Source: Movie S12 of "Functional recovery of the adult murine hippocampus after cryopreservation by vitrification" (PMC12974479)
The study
The authors load adult mouse (C57BL/6J) brain slices with cryoprotectant, cool them to liquid-nitrogen temperature, rewarm them, and test tissue structure and function. The cryoprotectant, V3, is a mixture of dimethyl sulfoxide, ethylene glycol, formamide and polyvinylpyrrolidone.

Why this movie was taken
It belongs to a series in which slices loaded with different V3 concentrations are watched during slow or rapid rewarming. Here two slices are rewarmed slowly side by side: left, loaded with 65% w/v V3; right, 0% (no V3). They are horizontal slices containing the hippocampus, 350 µm thick in the paper's protocol, lying on a polyester mesh and covered with isopentane at -160 °C at the start. Stereomicroscopy, lit from behind, no fluorescent marker. Transparency is the readout: the authors take clear, glossy tissue as glass-like and dull, opaque tissue as containing ice. Mesh size 74 µm; no clock or scale bar is visible in the frames supplied, and the frame interval is not stated.

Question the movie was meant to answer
Does the appearance of each slice change during slow rewarming, and do the two slices differ?

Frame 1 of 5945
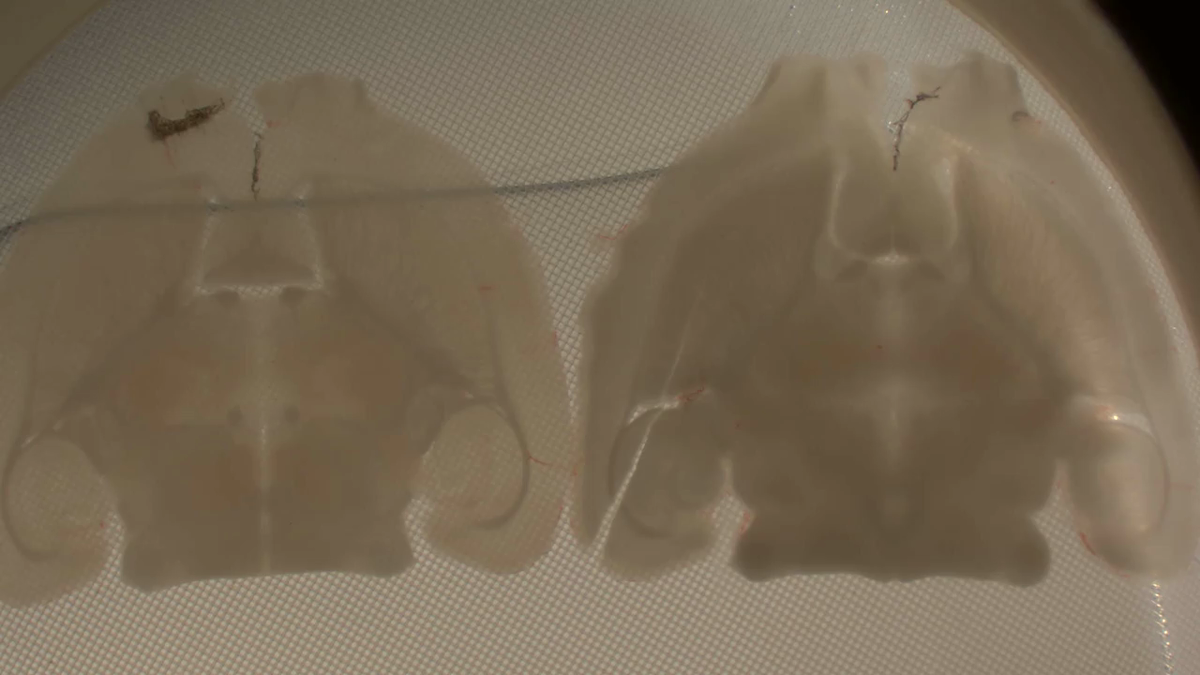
Two adult mouse brain slices lie on the mesh, each a horizontal section with frontal cortex at one end, septum and striatum behind it, thalamus and midbrain in the middle, and the hippocampal regions curling at the posterolateral edges. In life, water fills their neurons, glia and extracellular space. On cooling, that water normally crystallises, and ice draws water out of cells, concentrates solutes and can disrupt membranes and synapses. V3's small solutes interfere with water's ordering and, with PVP, raise viscosity, so at high concentration the water can solidify as a glass. Slow rewarming tests that state: once the glass softens, water regains mobility and may crystallise before everything melts.

At this cold start, the 65% slice is pale and fairly even, with mesh faintly visible through its thinner-looking hippocampal regions, consistent with vitrified tissue. The 0% slice is hazy: its striatal bundles are veiled, its cortex hides the mesh, and its external capsule is a blurred pale band. A companion slice with 45% V3, reported as fully crystallised on cooling, starts with the same pale capsule, so residual ice is a good reading here. Density of thalamus and midbrain is weaker evidence, because myelin scatters too and V3 could clear tissue by matching its refractive index. A narrow split crosses the 0% slice near one hippocampus; whether freezing or handling caused it is unknown.

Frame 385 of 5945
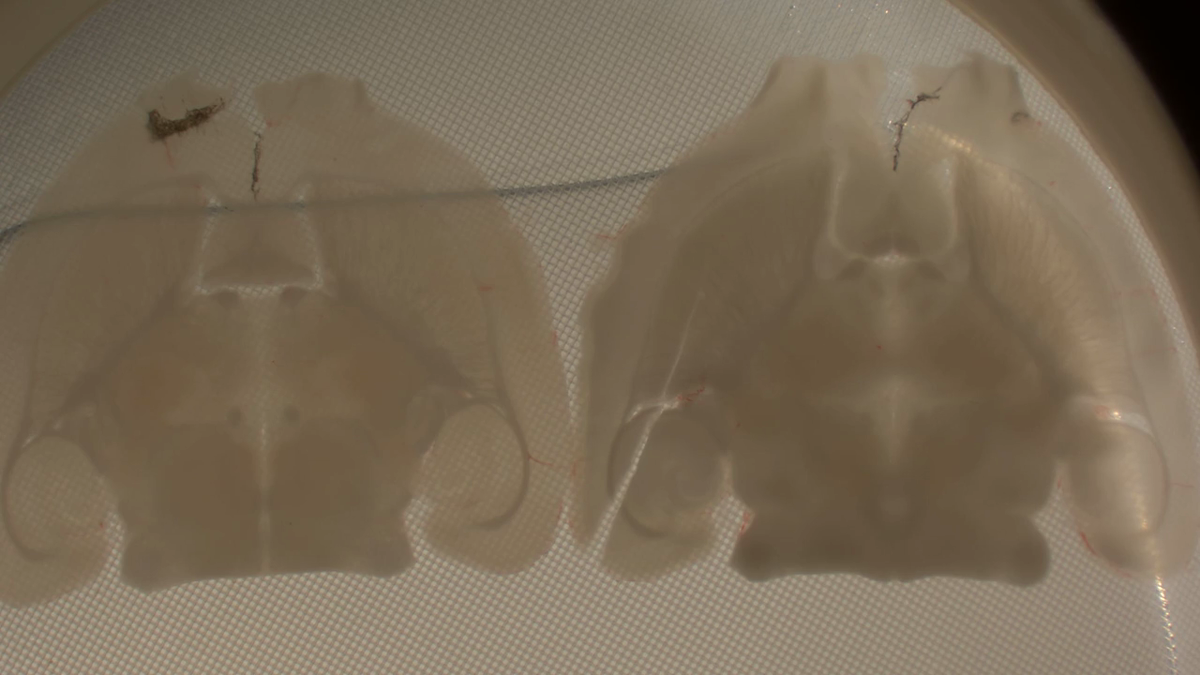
The 0% slice is already losing haze, while the 65% slice holds its state. In the untreated tissue, striatum, thalamus and midbrain each pass about 2% more light than at the start, the striatal bundles are slightly crisper, and a thin dark line begins to appear where the external capsule was only a pale band. Bare mesh and the 65% slice change by less than about 1%, so the change belongs to the untreated tissue. Less ice, or fewer and larger crystals, would both let more light through. The split in front of the hippocampus also opens slightly, from well under one mesh spacing to about one.

In the 65% slice, the hippocampal regions still let the mesh show through and no cloudy patch appears or spreads, so there is no optical sign that its water has begun to crystallise. If it is still near its starting -160 °C, the tissue is probably a glass, or so viscous that water molecules cannot rearrange fast enough to build ice. In the comparable mixture M22, the glass softens just below -122 °C (PMC12474906), but no temperature is shown here. Crystals too small to scatter much light would also go unseen.

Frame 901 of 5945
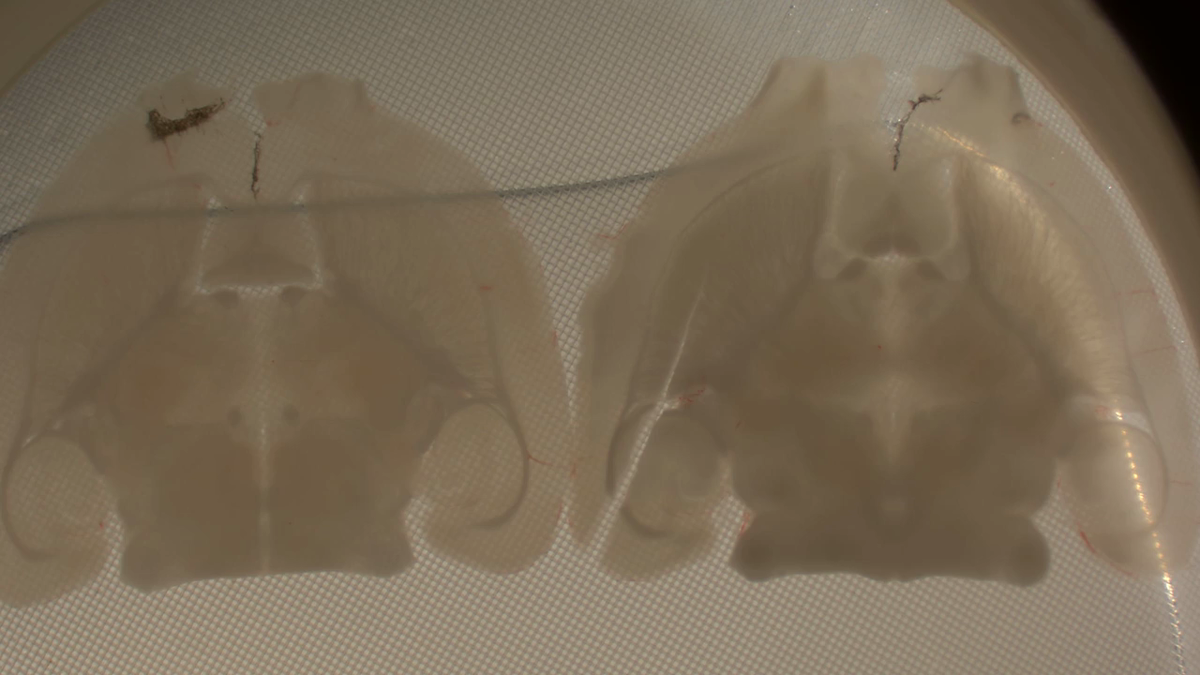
The 0% slice keeps scattering less light, while the 65% slice holds steady. In the untreated tissue, a blurred glint beneath the hippocampus on the dish-edge side sharpens into separate mesh points, although the same glint on the bare mesh beyond was sharp from the start, so the haze was in the slice. Thalamus and midbrain also brighten by about another 2%. On the split side, the external capsule turns from a pale band into a thin dark line, most clearly toward the front. Myelin now scatters more than the grey matter around it, as if the haze that masked it is going.

If the haze is ice, melting would remove it; small crystals merging into fewer, larger ones would also leave fewer scattering surfaces. Nothing here separates the two. The split widens to about one and a half mesh spacings in front of the hippocampus, so its banks are moving apart, which suits tissue that is becoming less rigid. The 65% slice neither clouds nor clears, giving no sign of crystallisation on warming.

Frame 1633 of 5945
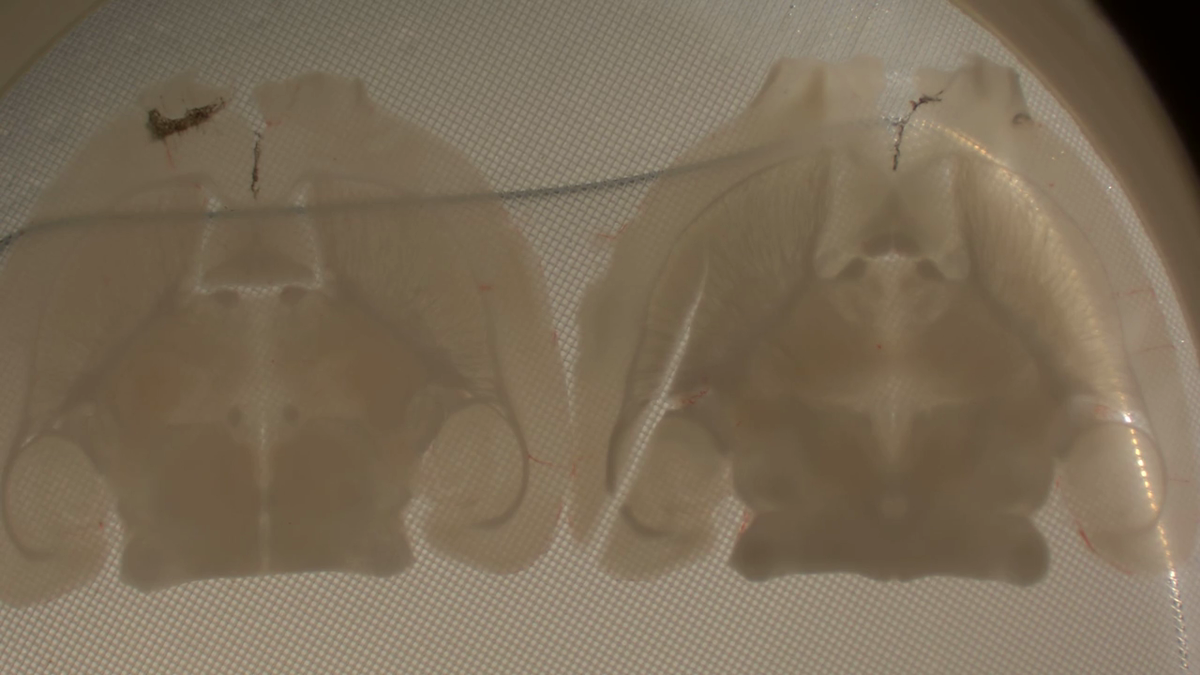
The 0% slice keeps losing scatter on both sides. On the inner side, striatal fibre bundles emerge from haze as distinct streaks, the external capsule is now a crisp dark line between striatum and cortex, and mesh shows through the septum and frontal cortex. Haze goes unevenly: a greyish patch of lateral cortex beside the split still hides the mesh. Bare mesh and the 65% slice stay level, so clearing isopentane is not the explanation. The companion 45% slice, reported as fully crystallised on cooling, goes through the same sequence late in its rewarming, so melting of residual ice is probable here; crystal coarsening remains possible.

Thalamus and midbrain have also brightened, by about 5-6% since the start, yet remain the densest regions. They stay dense in the 45% slice after it clears too, so myelin and thickness may suffice. The split now measures about two mesh spacings in front of the hippocampus and has roughly doubled in width farther forward. That is real separation of its banks, probably in softened tissue, in addition to any existing crack being revealed.

The 65% slice shows no clouding, so no crystallisation large enough to scatter light is evident during this warming.

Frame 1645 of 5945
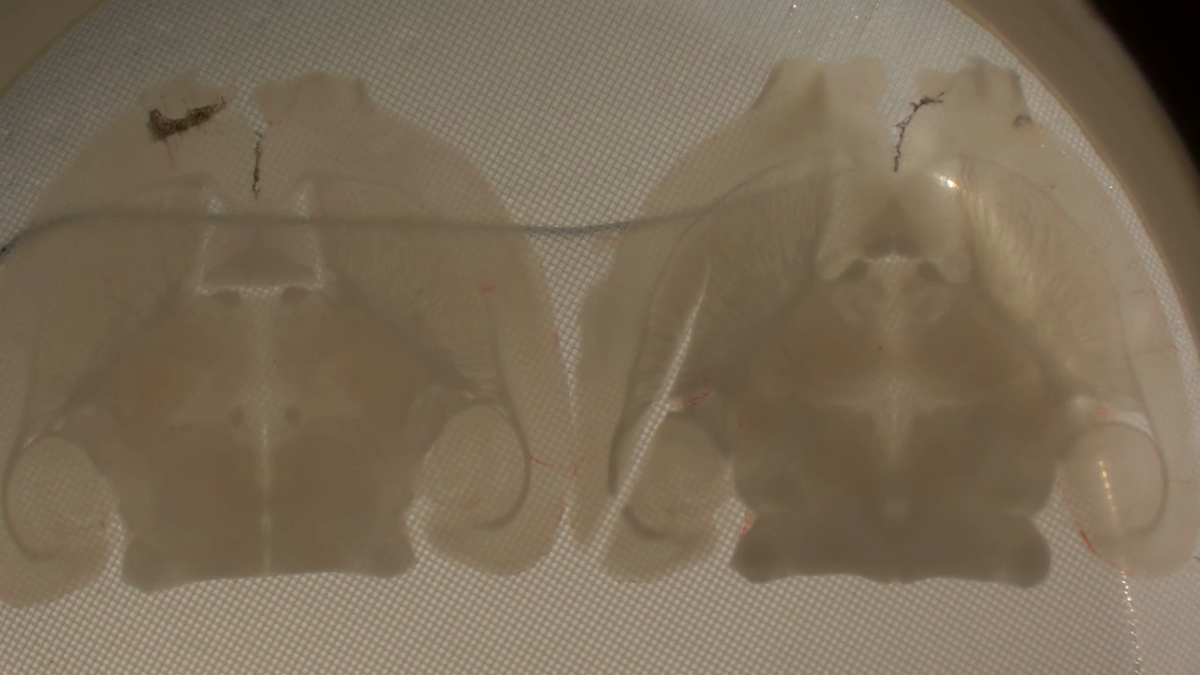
Neither slice visibly changes its physical state in this short interval; what shifts is the light reaching them. In the 0% slice, the bright band jumps within a few frames from the outer striatum to its medial side, while the tissue outlines and the split beside the hippocampus keep their form. Ice melting or recrystallising should not carry a bright stripe sideways across intact anatomy. The blurred dark line over both slices shifts too, so the isopentane surface, or something in it, was probably disturbed and redirected the light.

The striatal fibre bundles stay visible where the band has left, so their contrast does not depend on it alone, and the clearing seen so far survives the change of lighting. Thalamus and midbrain remain dense, which myelin alone could explain. The 65% slice still shows no clouding that would suggest crystallisation.

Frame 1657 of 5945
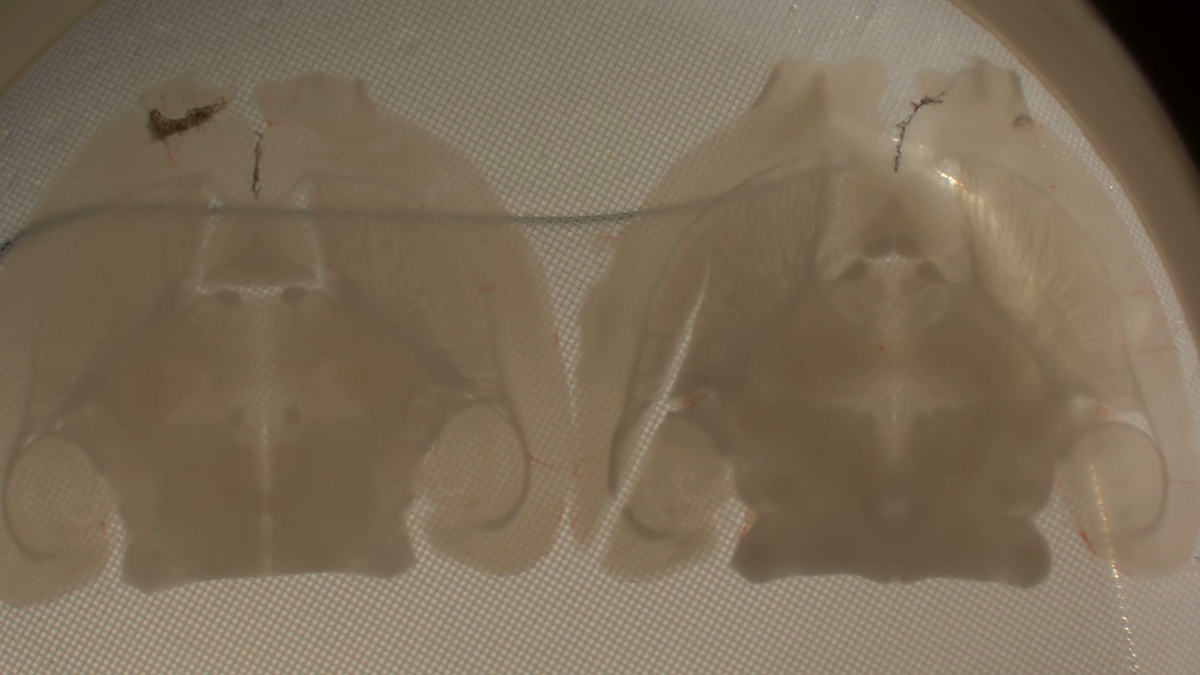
Neither slice changes physical state in this brief interval. In the 0% slice, the striatal bundles, the vessels crossing the lateral cortex and the split look as they did just after the light jumped. The 65% slice's striatum and thalamus also keep their contrast within the small fluctuation between frames, so the two tissues show no shared gain. The light is simply settling after the isopentane was disturbed.

The haze lost earlier from the untreated slice has therefore not returned under the new lighting, which fits a lasting change in its tissue. Its thalamus and midbrain stay dense, and the greyish patch of lateral cortex beside the split is still there, so clearing is incomplete. The 65% slice still lets mesh show through its hippocampal regions, with no cloudy patch to suggest that its water has begun to crystallise.

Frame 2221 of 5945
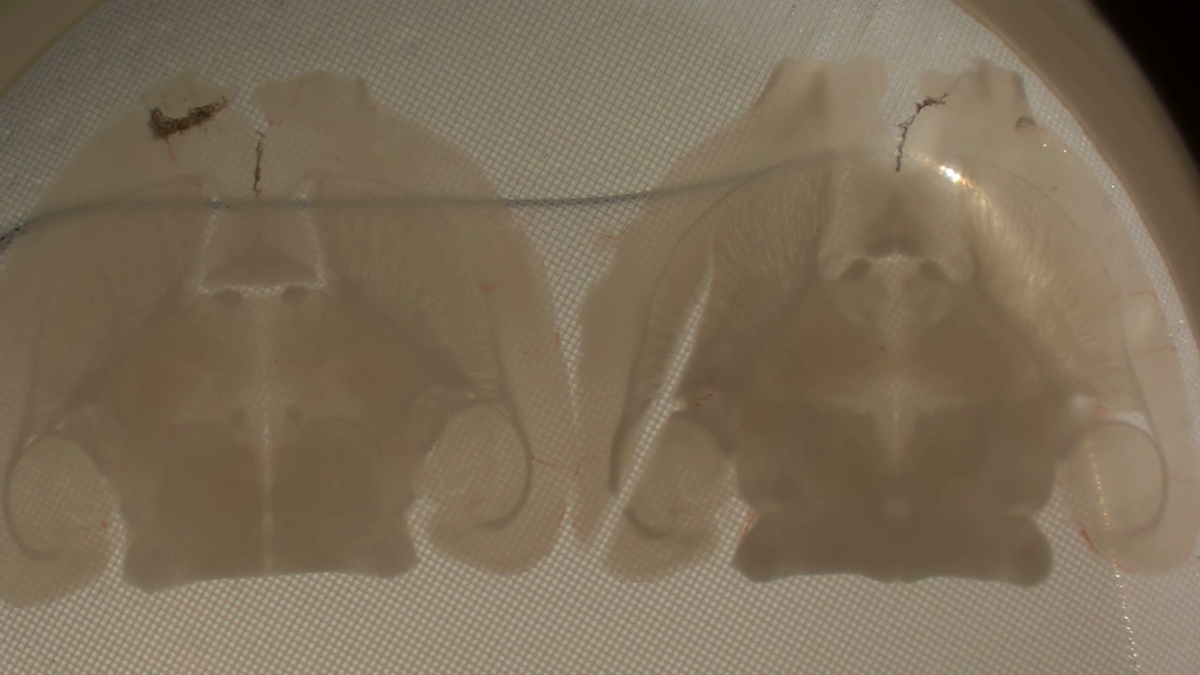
The 0% slice clears further and its split keeps opening, while the 65% slice shows no sign of crystallising. In the untreated tissue, the striatal bundles on the split side stand out as finer streaks, and the greyish patch in the lateral cortex beside the split gradually fades toward its surroundings. Because that patch fades locally and over many frames, loss of the last ice there is plausible; coarsening of crystals could look similar. Striatal contrast in the 65% slice stays nearly level, so a clearer view through the isopentane cannot account for most of the gain.

The split widens to about two and a half mesh spacings in front of the hippocampus. Farther forward it grows by roughly 40%, and its tip becomes brighter and broader. The tissue banks are drawing apart, probably because softened tissue relaxes around an existing cut or crack. Thalamus and midbrain hardly change, so most of their clearing came earlier. The 65% slice's hippocampal regions still pass mesh detail without clouding, so its water remains glassy or, if already a viscous liquid, free of visible ice.

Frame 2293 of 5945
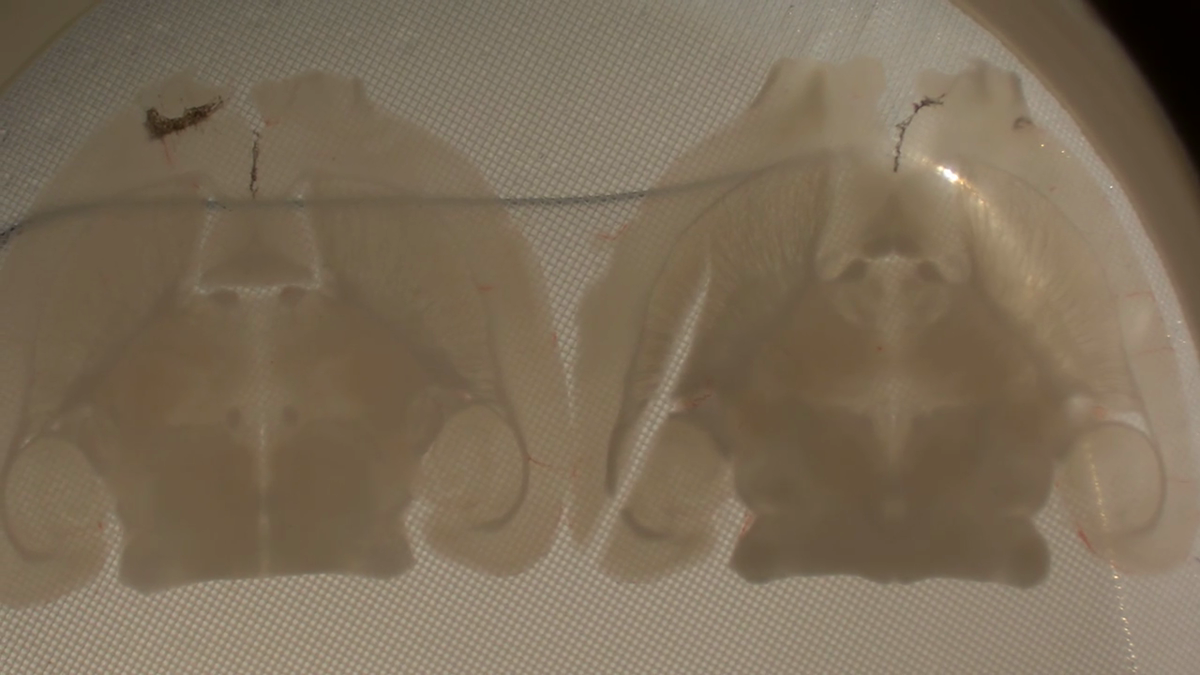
Neither slice visibly changes its physical state over this short interval. The dish is nudged and comes back, and the image is a little softer afterwards, including the bare mesh. In the 0% slice, thalamus and midbrain stay as dense as before, and the split is at most slightly wider, continuing its slow opening. Small differences in the striatal bundles near the bright band are too dependent on the glancing light to report ice.

The 65% slice develops no cloudy patch or spreading front, and its hippocampal regions still pass some mesh detail. Its thalamus transmits the same light as before, so the slight loss of crispness is optical and not newly formed ice. Its water therefore remains without visible crystals, whether as glass or as a very viscous liquid; appearance alone cannot separate these.

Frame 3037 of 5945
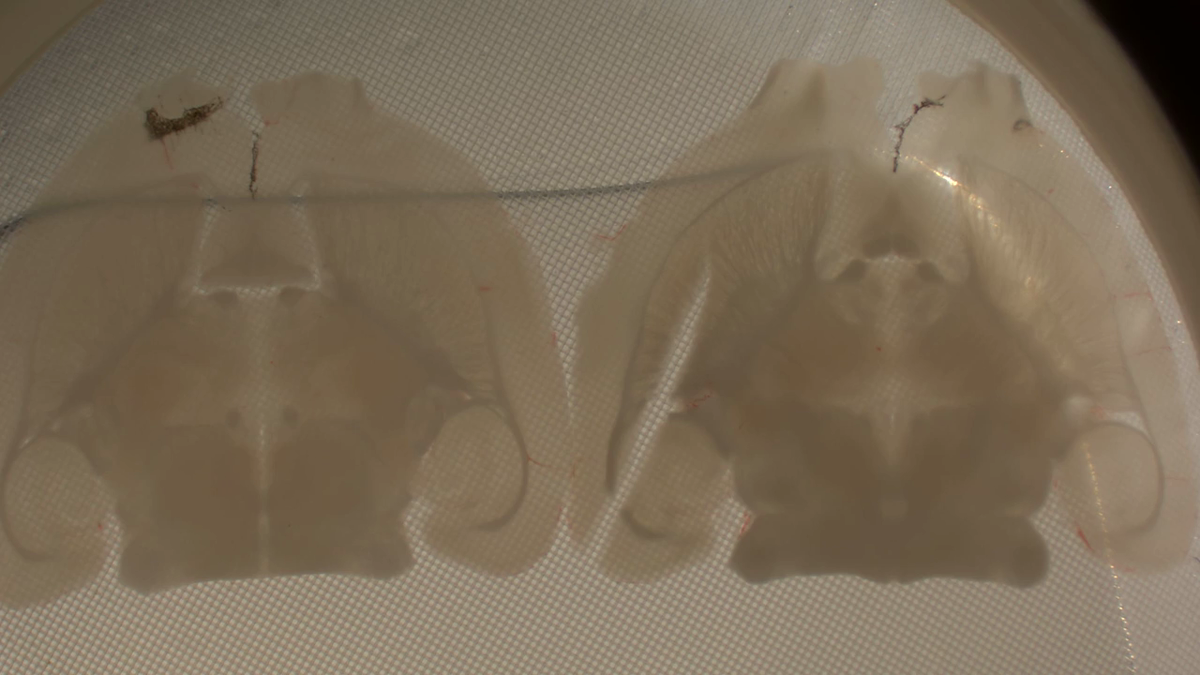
The 0% slice finishes most of its clearing, while the 65% slice does not change. In the untreated tissue, the last greyish patch of lateral cortex beside the split disappears, and mesh can be followed faintly through more of that cortex. The gain is now small and local, with thalamus brightening by less than 1%. The companion 45% slice also levels off after its haze goes, with sharp striatal bundles, a dark external capsule and dense thalamus and midbrain. The 0% slice now looks like that, which suggests that most of the ice able to haze it has melted, although no temperature confirms it.

The split continues to open slowly, to nearly three mesh spacings in front of the hippocampus, as its softened banks probably relax.

The 65% slice keeps the same contrast between thalamus and midbrain and the same faint striatal streaks. They look crisper only because the image has recovered from the disturbance near frame 2293. No cloudy patch forms, and mesh still shows through the hippocampal regions, so there is no sign of ice growth or of an optical change that could mark a softening glass.

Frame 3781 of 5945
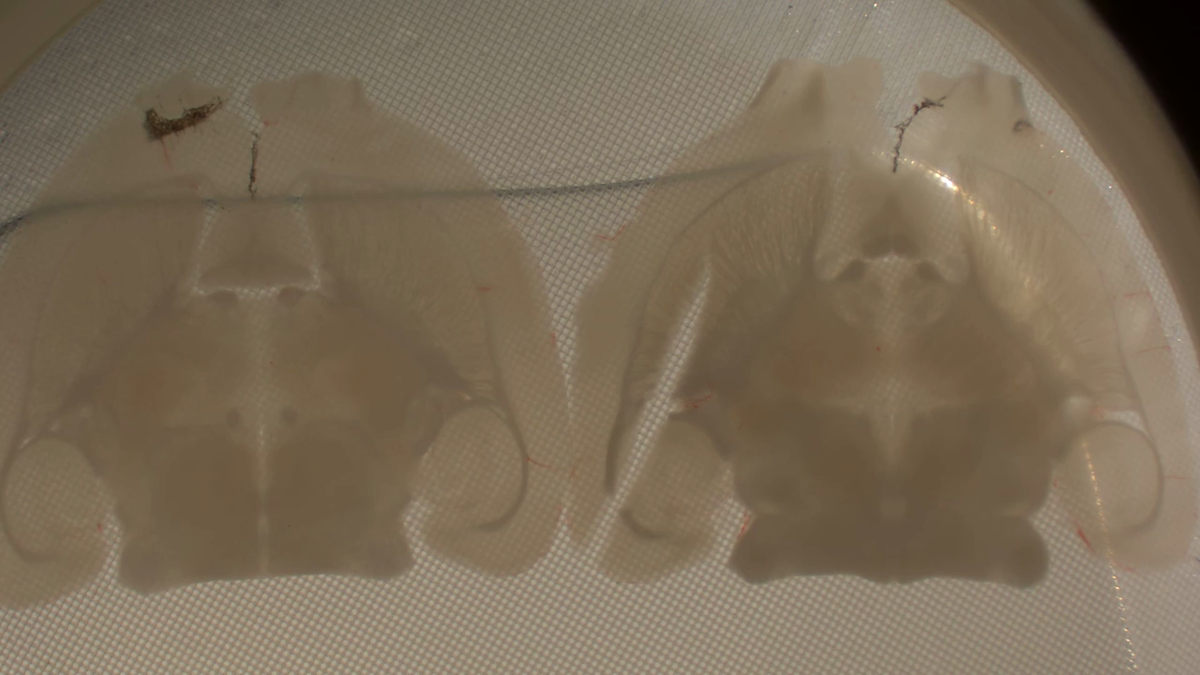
Neither slice passes through a visible phase change over this long interval. In the 0% slice, striatal bundle contrast is level and the thalamus and septum brighten by only about half a percent, so its clearing has nearly stopped. Thalamus and midbrain remain dense. This is what tissue would do if its haze-forming ice had already melted, leaving myelin and thickness to set its opacity. Stable ice too coarse to scatter much light cannot be excluded.

The split is still creeping wider, most clearly in its forward part, so tissue mechanics continue to change after the optical change has slowed. Slow relaxation of soft tissue is a likely cause. The midbrain keeps its width, so the whole slice is not shrinking.

The 65% slice keeps its faint striatal streaks and its contrast between thalamus and midbrain, and no opaque patch nucleates or spreads. If V3's glass has already softened, its viscosity and solutes are probably still holding ice below visible size. No distinct transition in this slice marks when that softening might have occurred.

